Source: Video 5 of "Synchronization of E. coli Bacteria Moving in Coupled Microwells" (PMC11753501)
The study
The authors make shallow microcavities (2.5 µm deep) in the silicone PDMS, let single swimming Escherichia coli cells enter them from a bulk culture, and track the cells to study how confinement affects their motion. They vary cavity size and shape, and in other experiments connect neighbouring cavities by narrow channels. The strain is delta CheA, described as smooth swimming.

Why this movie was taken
It is a single-cell confinement test in which the cavities are inverted. The cavities are circular, 30 µm in diameter, and are not described as connected. The view shows four cavities in a two-by-two layout. Imaging is label-free transmitted light (the paper says both phase contrast and bright-field), 100× oil objective, 30 °C. Coloured dots and lines appear to be tracking overlays, one colour per tracked cell; they are not fluorescence. Recordings in the study were typically taken at one frame per 0.23 s, but the interval for this movie is not stated and no clock is printed. Scale bar 10 µm.

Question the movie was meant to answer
How, and where within the cavity, do single E. coli cells move when the cavity is inverted?

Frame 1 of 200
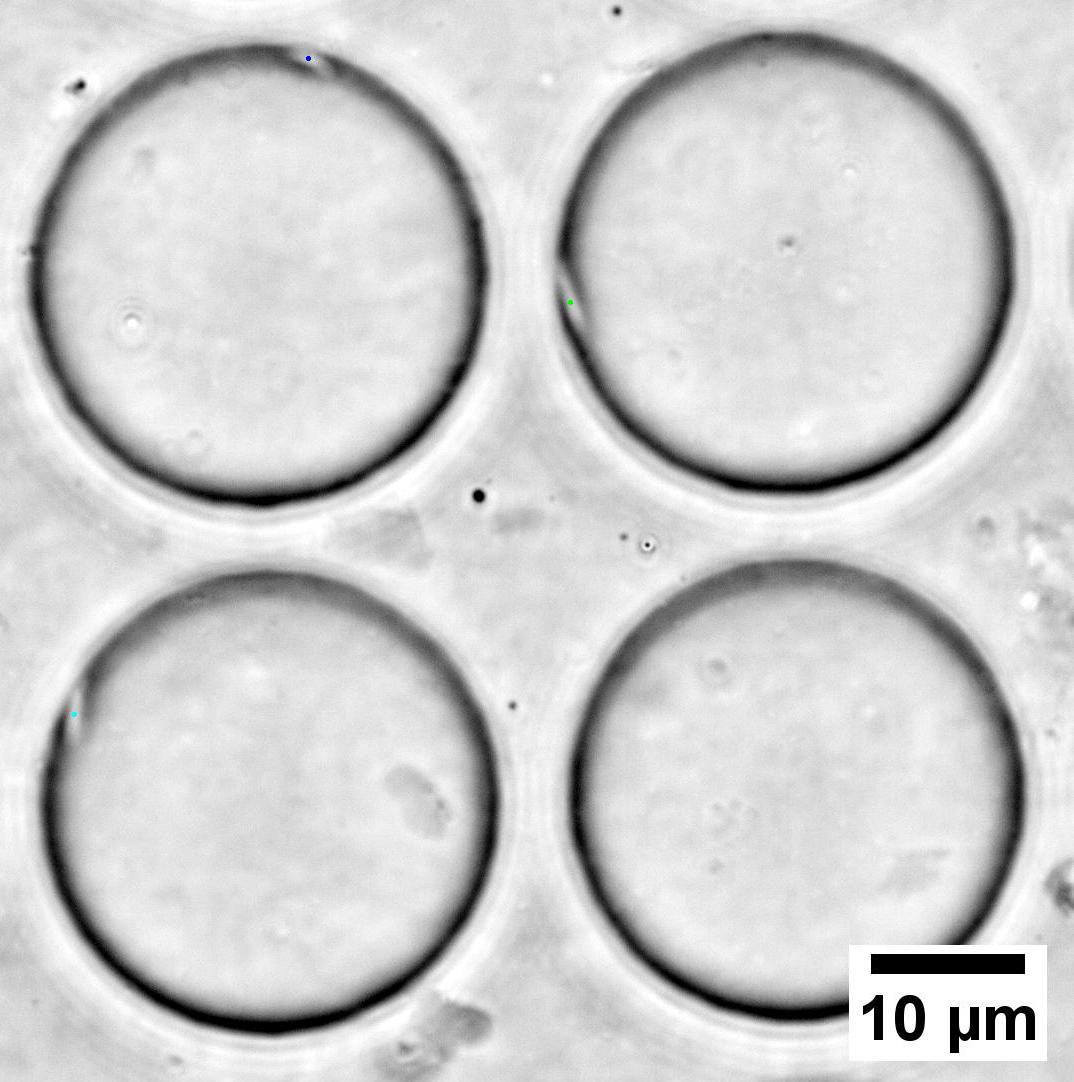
Each tracked E. coli is a rod driven by several flagella, whose motors use the inward flow of protons to turn a helical bundle behind the body. In wild-type cells, the kinase CheA phosphorylates CheY, and CheY-P switches motors to clockwise rotation, causing tumbles. Without CheA, the motors should stay counterclockwise, so these cells swim in long runs and have almost no active way to turn away from a wall.

The cavity therefore does much of the steering. Its 2.5 µm depth leaves a cell little more than two body widths of height, always close to floor or roof. In other work, bundle and body counter-rotate, and drag against a nearby surface bends the path into circles of fixed handedness; side walls also capture and align swimmers. Inverting the cavity probes whether that handedness and wall preference depend on which surface the cell runs along.

Here three cavities each hold one tracked cell, and all three cells already lie at the side wall, their long bodies roughly parallel to it, while the fourth has no tracked cell. This fits wall capture, but one frame cannot show whether they are swimming, which way they travel, or whether any is stuck.

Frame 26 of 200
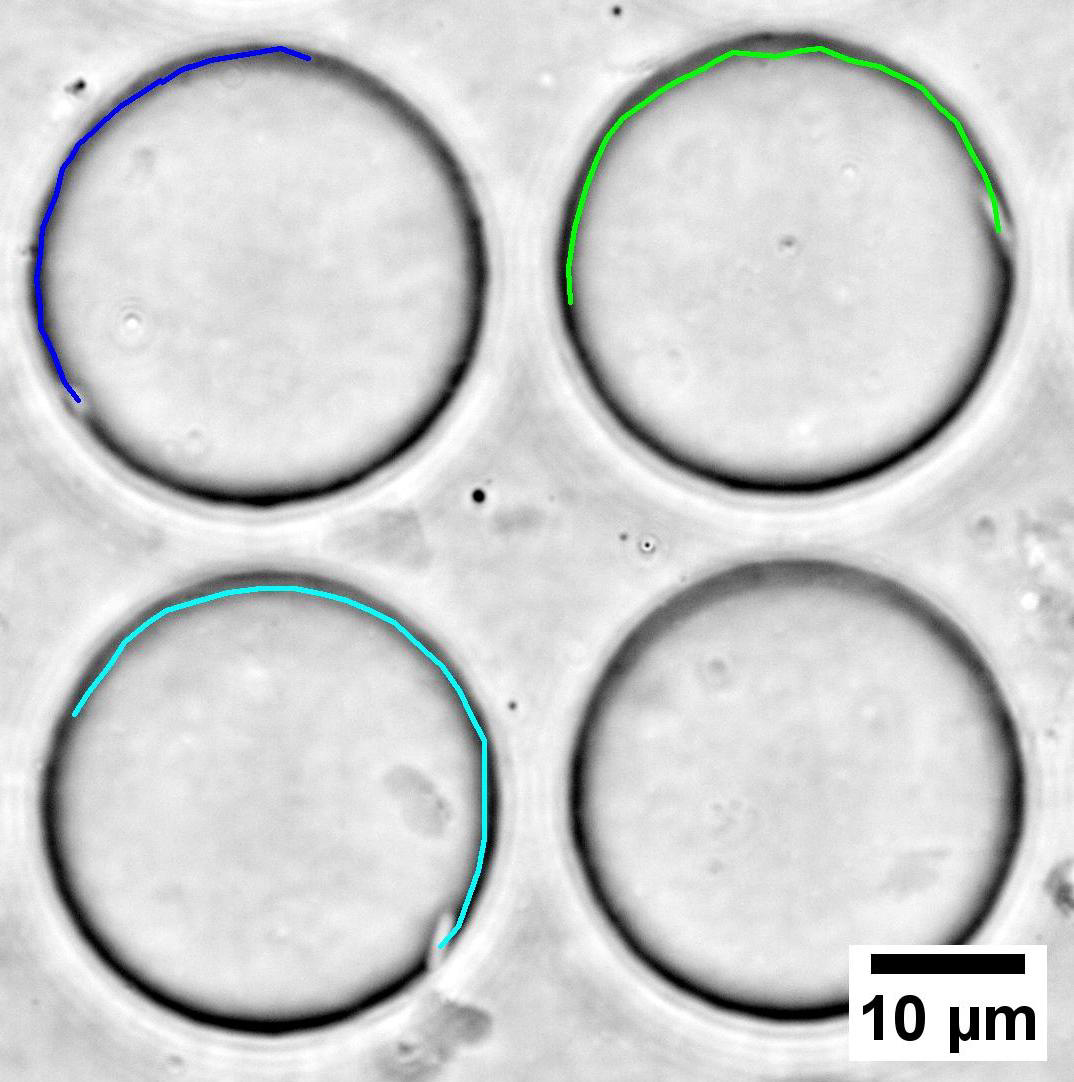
All three cells are swimming under power and staying captured at the side wall. Each keeps one heading, with no reversal or crossing of the interior, as expected if motors without CheA stay counterclockwise. The curved wall probably keeps realigning each body: thrust presses the cell against it, and steric contact and hydrodynamic drag turn it along the rim.

Two cells run clockwise in this view, each covering about half the circumference (about 45-48 µm). The third runs counterclockwise and covers less, about 35 µm, mainly because it slows to roughly 1 µm per frame around frames 4-16 and then recovers to about 1.6. Its shortfall is thus largely a passing slowdown, perhaps closer PDMS contact or a poorly formed bundle. At the study's typical frame interval the averages would be roughly 6-8 µm/s, slower than is usual for free-swimming E. coli. Drag from nearby surfaces could contribute, but the interval here is unconfirmed.

The opposite directions show that this geometry does not force a single handedness on every cell. The odd cell may be running along the opposite horizontal surface, or may have kept the heading with which it first met the wall; its height cannot be read here.

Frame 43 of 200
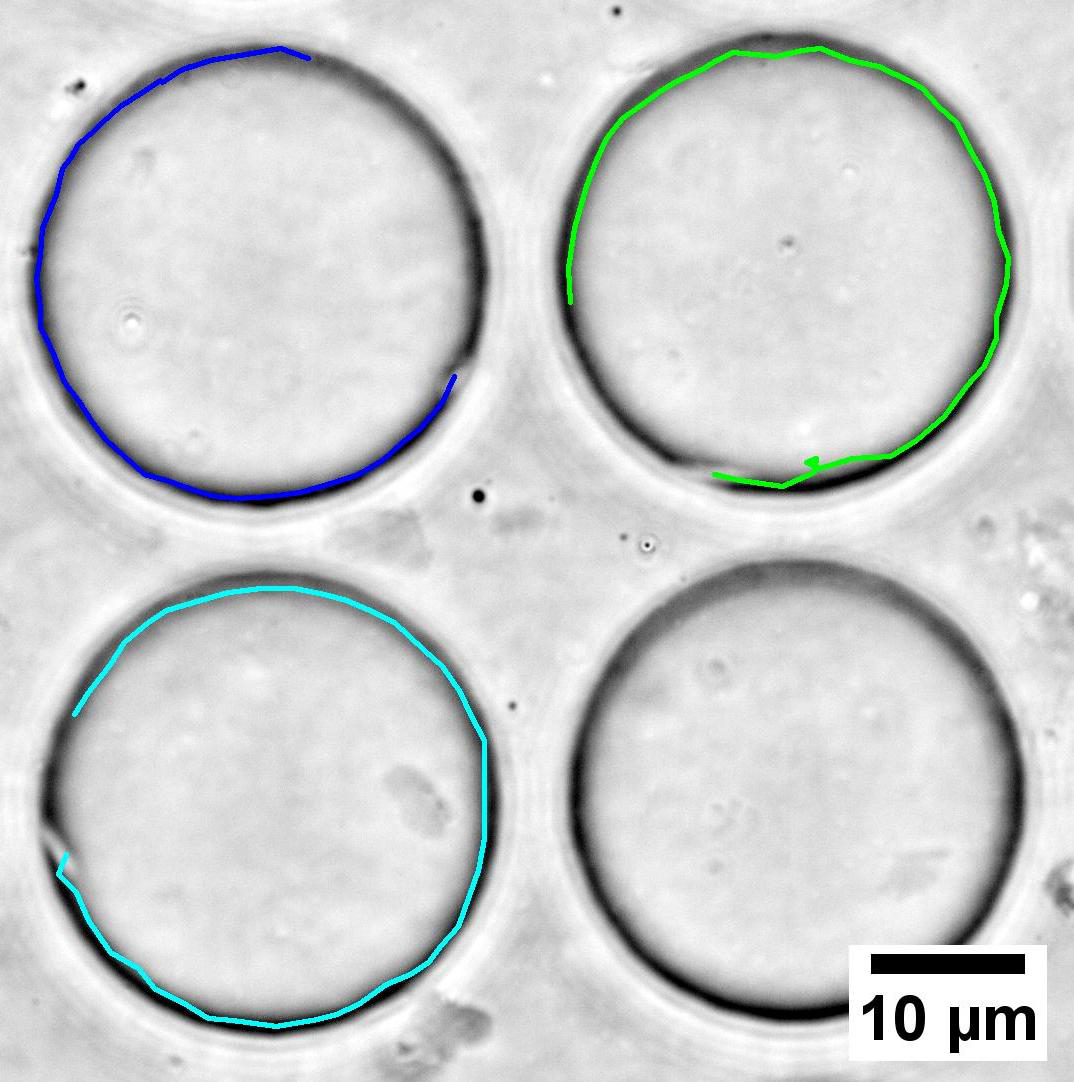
All three E. coli stay captured at the side wall and keep their original headings, so wall alignment now persists over most of a lap (roughly 70-90% of the circumference). The counterclockwise cell covers about 29 µm in these 17 frames, close to the 30 and 33 µm of the two clockwise cells. Its earlier lag therefore does not reflect a fixed cost of its direction.

One clockwise cell shows how wall capture recovers from a disturbance. At frame 37 its body stands steeply inward with the leading pole still at the wall, and for about three frames (37-40) it makes almost no progress along the rim. It then swings back down: by frame 43 it lies along the wall again and moves at its former pace in the same direction. Probably the leading pole or a flagellum caught briefly on the PDMS, or the bundle loosened, before thrust and wall contact turned the body back. A CheA-driven tumble is unlikely in this strain, but the flagella are not visible.

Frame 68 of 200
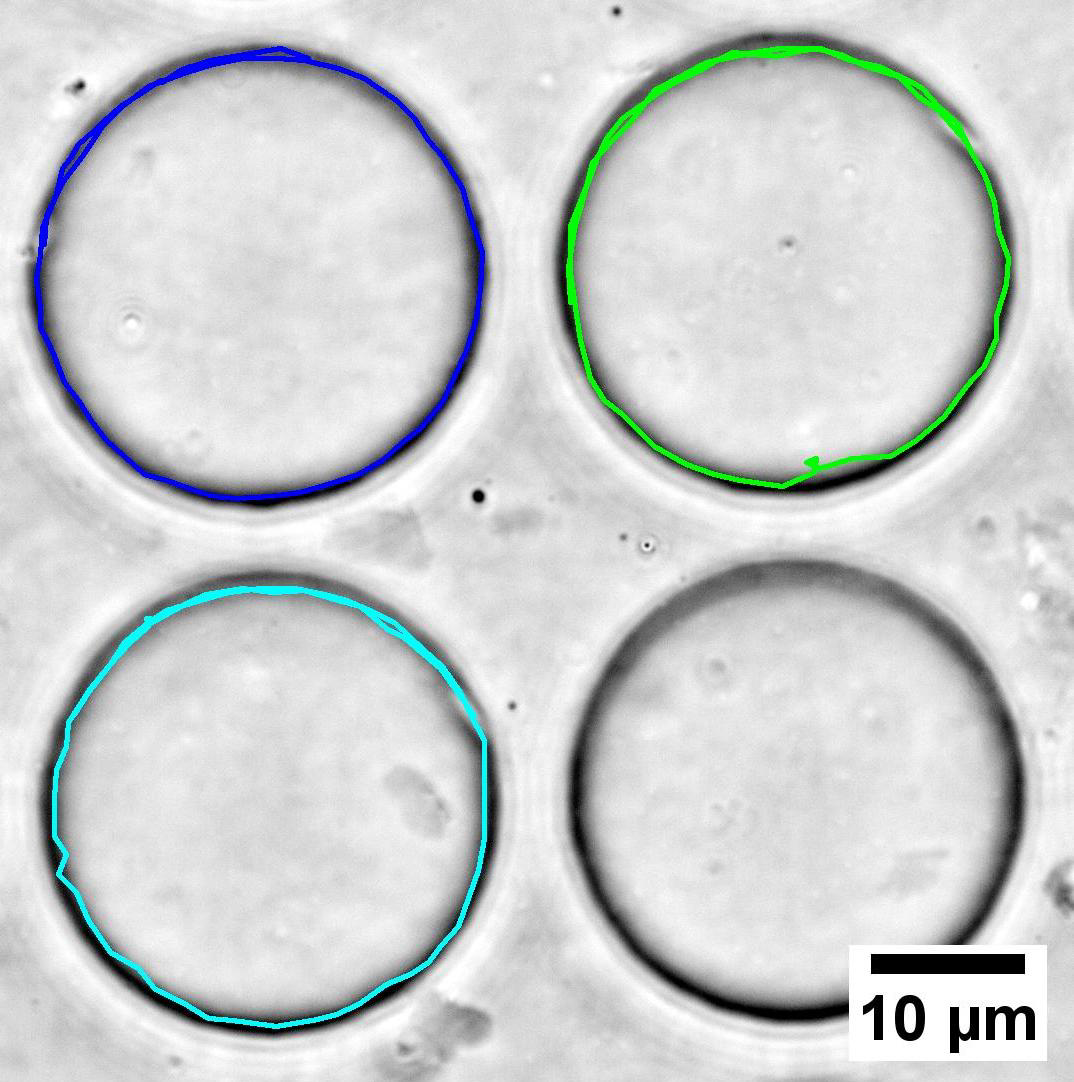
All three E. coli have now completed a full circuit and begun a second lap, so wall capture outlasts one trip around the cavity. Each cell retraces its first path to within about a body width, with its original heading and no crossing of the interior. Small wobbles in orientation are probably corrected by thrust into the concave wall, and motors without CheA offer no tumble to break the alignment.

The counterclockwise cell covers about 50 µm in 25 frames and the two clockwise cells about 53 and 41 µm, so the direction of circling does not set speed. The slowest cell loses distance mainly in a short stall around frames 51-55, then regains its pace without turning round. This is not the cell disturbed near frame 37, so brief hindrance is not peculiar to one swimmer. Transient sticking to PDMS or a loosened flagellar bundle could explain it, but flagella remain unseen.

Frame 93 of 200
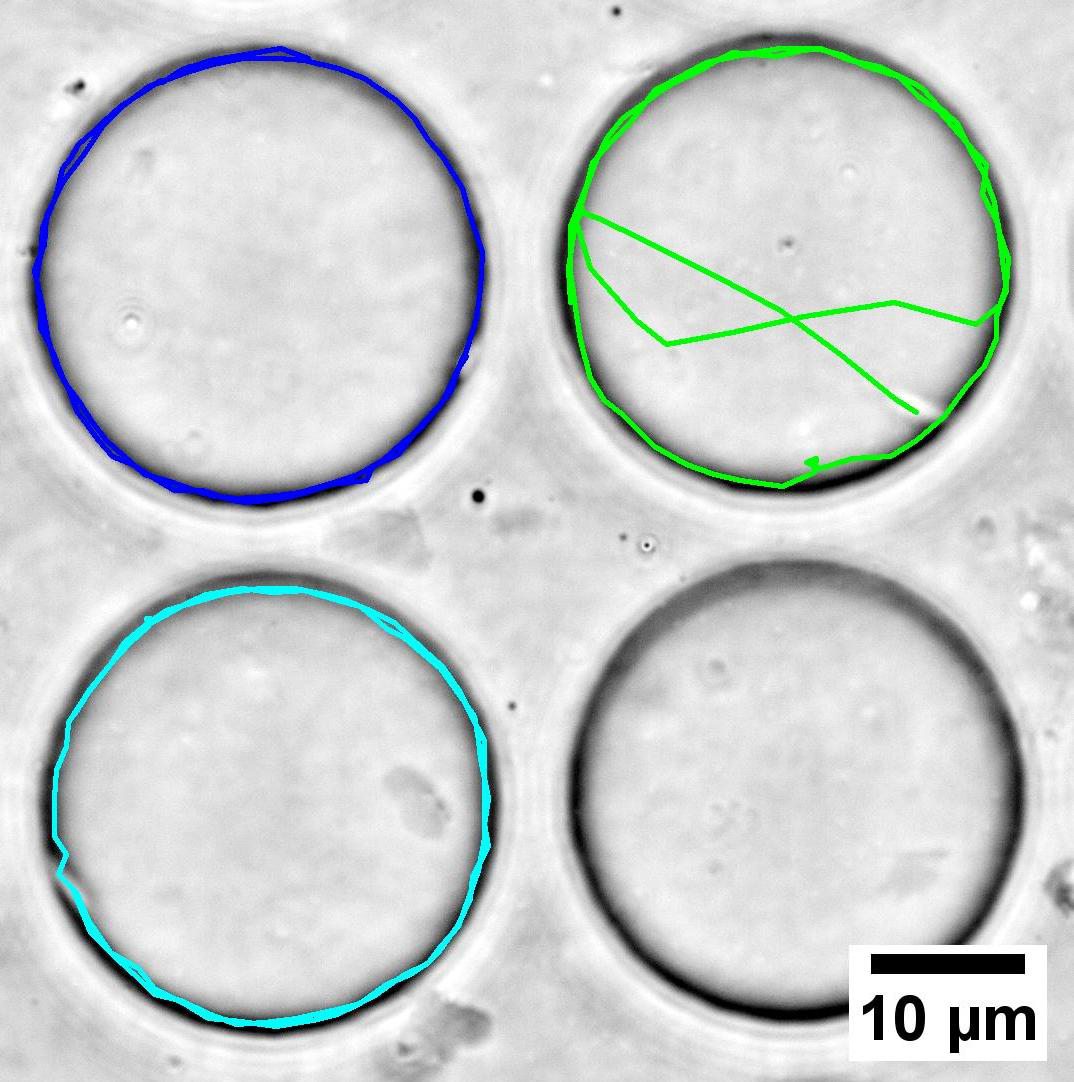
Wall capture now breaks for one of the two clockwise E. coli, so the alignment is long-lived but can be broken even without CheA-driven tumbles. The cell follows the wall to frame 74, swings sharply inward within one frame and crosses the cavity. Its path curves gently left, then at frames 79-80, still about 4 µm from the far wall, the cell slows and its body swings right by roughly 50°. No wall is touched there, so a side-wall catch cannot explain that turn; a loosened bundle or contact with floor or roof could.

The cell reaches the wall at frame 81, slides a little farther clockwise and halts along it until about frame 86. It then leaves roughly the way it came and almost reaches the far side by frame 93. Halting and backing out resembles the reversals of jammed E. coli lacking CheY, whose bundle destabilises and re-forms at the other end without motor switching (PMC7326100). Here flagella, and the pole leading each crossing, are unresolved. The paths form no constant-handed circle.

In the interior the cell covers roughly 4-5 µm per frame, against about 2 along the wall. Floor and roof are close everywhere, so extra side-wall drag probably explains the slower rim swimming.

The other two cells stay captured with unchanged headings, covering about 42-45 µm each.

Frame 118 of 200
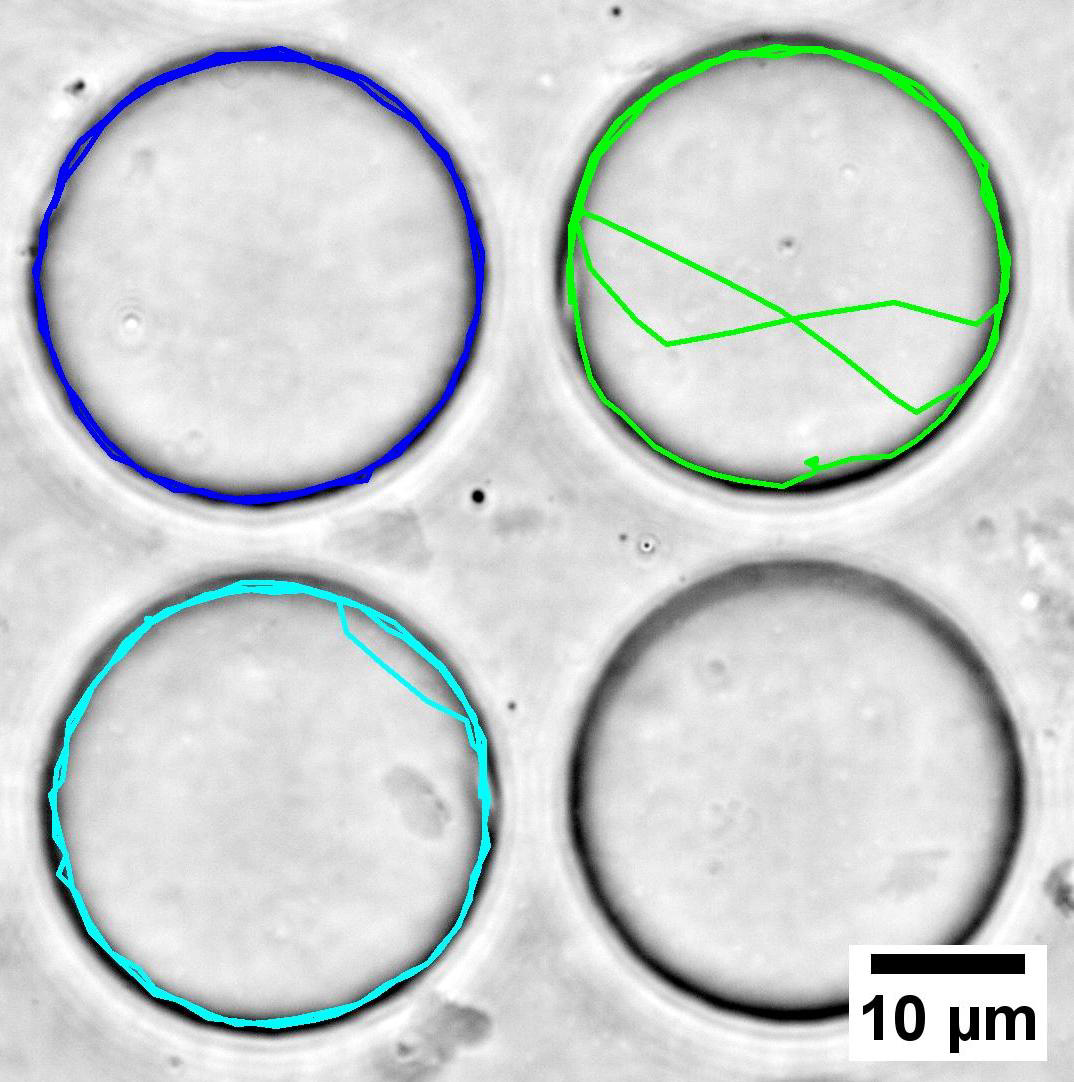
The E. coli that left the wall is recaptured, but now circles the opposite way. It met the far wall nearly head-on, tilted slightly toward the counterclockwise side, and from frame 93 runs counterclockwise over about two thirds of the rim (roughly 58 µm, without a visible stall). Circling direction is therefore not fixed for a cell. Contact angle probably chose it: thrust and wall contact rotate the rod the shorter way into alignment. A change of horizontal surface remains possible because height is unresolved.

The other clockwise cell shows a partial escape. Still along the wall at frame 111, it is thrown about 2 µm inward within one frame, then cuts a chord of about 10 µm, at most some 2.5 µm from its usual track, and is back at the wall by about frame 116 with its heading unchanged. Because the chord stays close to the wall's direction, the cell returns at a glancing angle, which probably preserved its heading. A sudden kick of this kind fits a brief catch or bundle disturbance better than a slow drift off the wall.

The original counterclockwise cell remains captured.

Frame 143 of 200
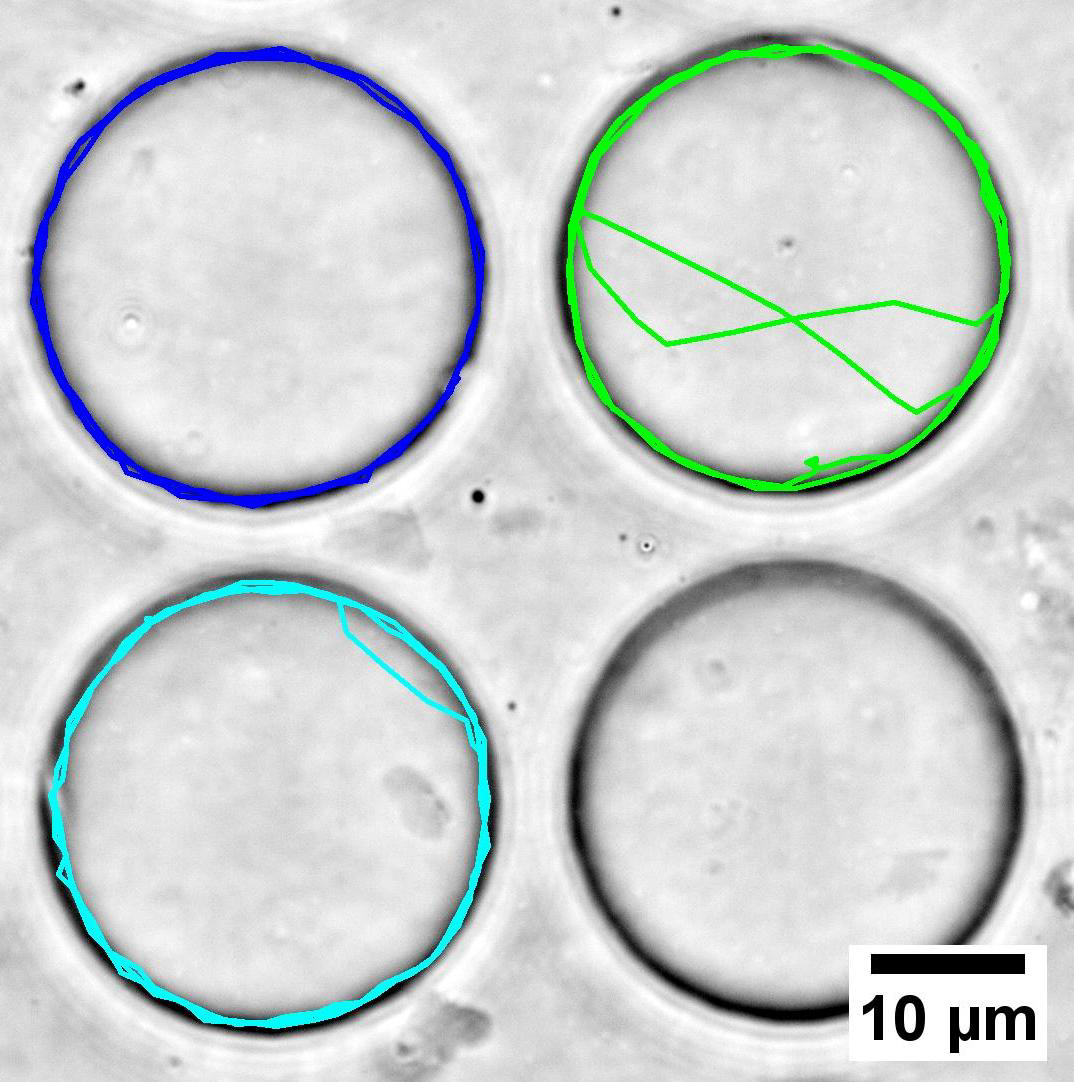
All three E. coli stay captured at the side wall with unchanged headings, and the cell that reversed its circling now has a stable new direction. It has gone more than a full counterclockwise lap since rejoining the wall, so recapture is as persistent as the first capture. Two cells now circle counterclockwise and one clockwise.

The reversed cell covers about 61 µm in these 25 frames at a fairly even pace, faster than its earlier clockwise runs, while the others cover roughly 43-46 µm. Circling the new way therefore costs it no speed. Cells may differ in motor output or bundle quality, or in distance from the wall, floor and roof; none of these is resolved.

It also passes the places where it earlier left and rejoined the wall without stalling. The escape was therefore probably a transient event in its flagella or contact, rather than an obstacle that always ejects swimmers. The clockwise cell likewise regained full alignment after its partial escape.

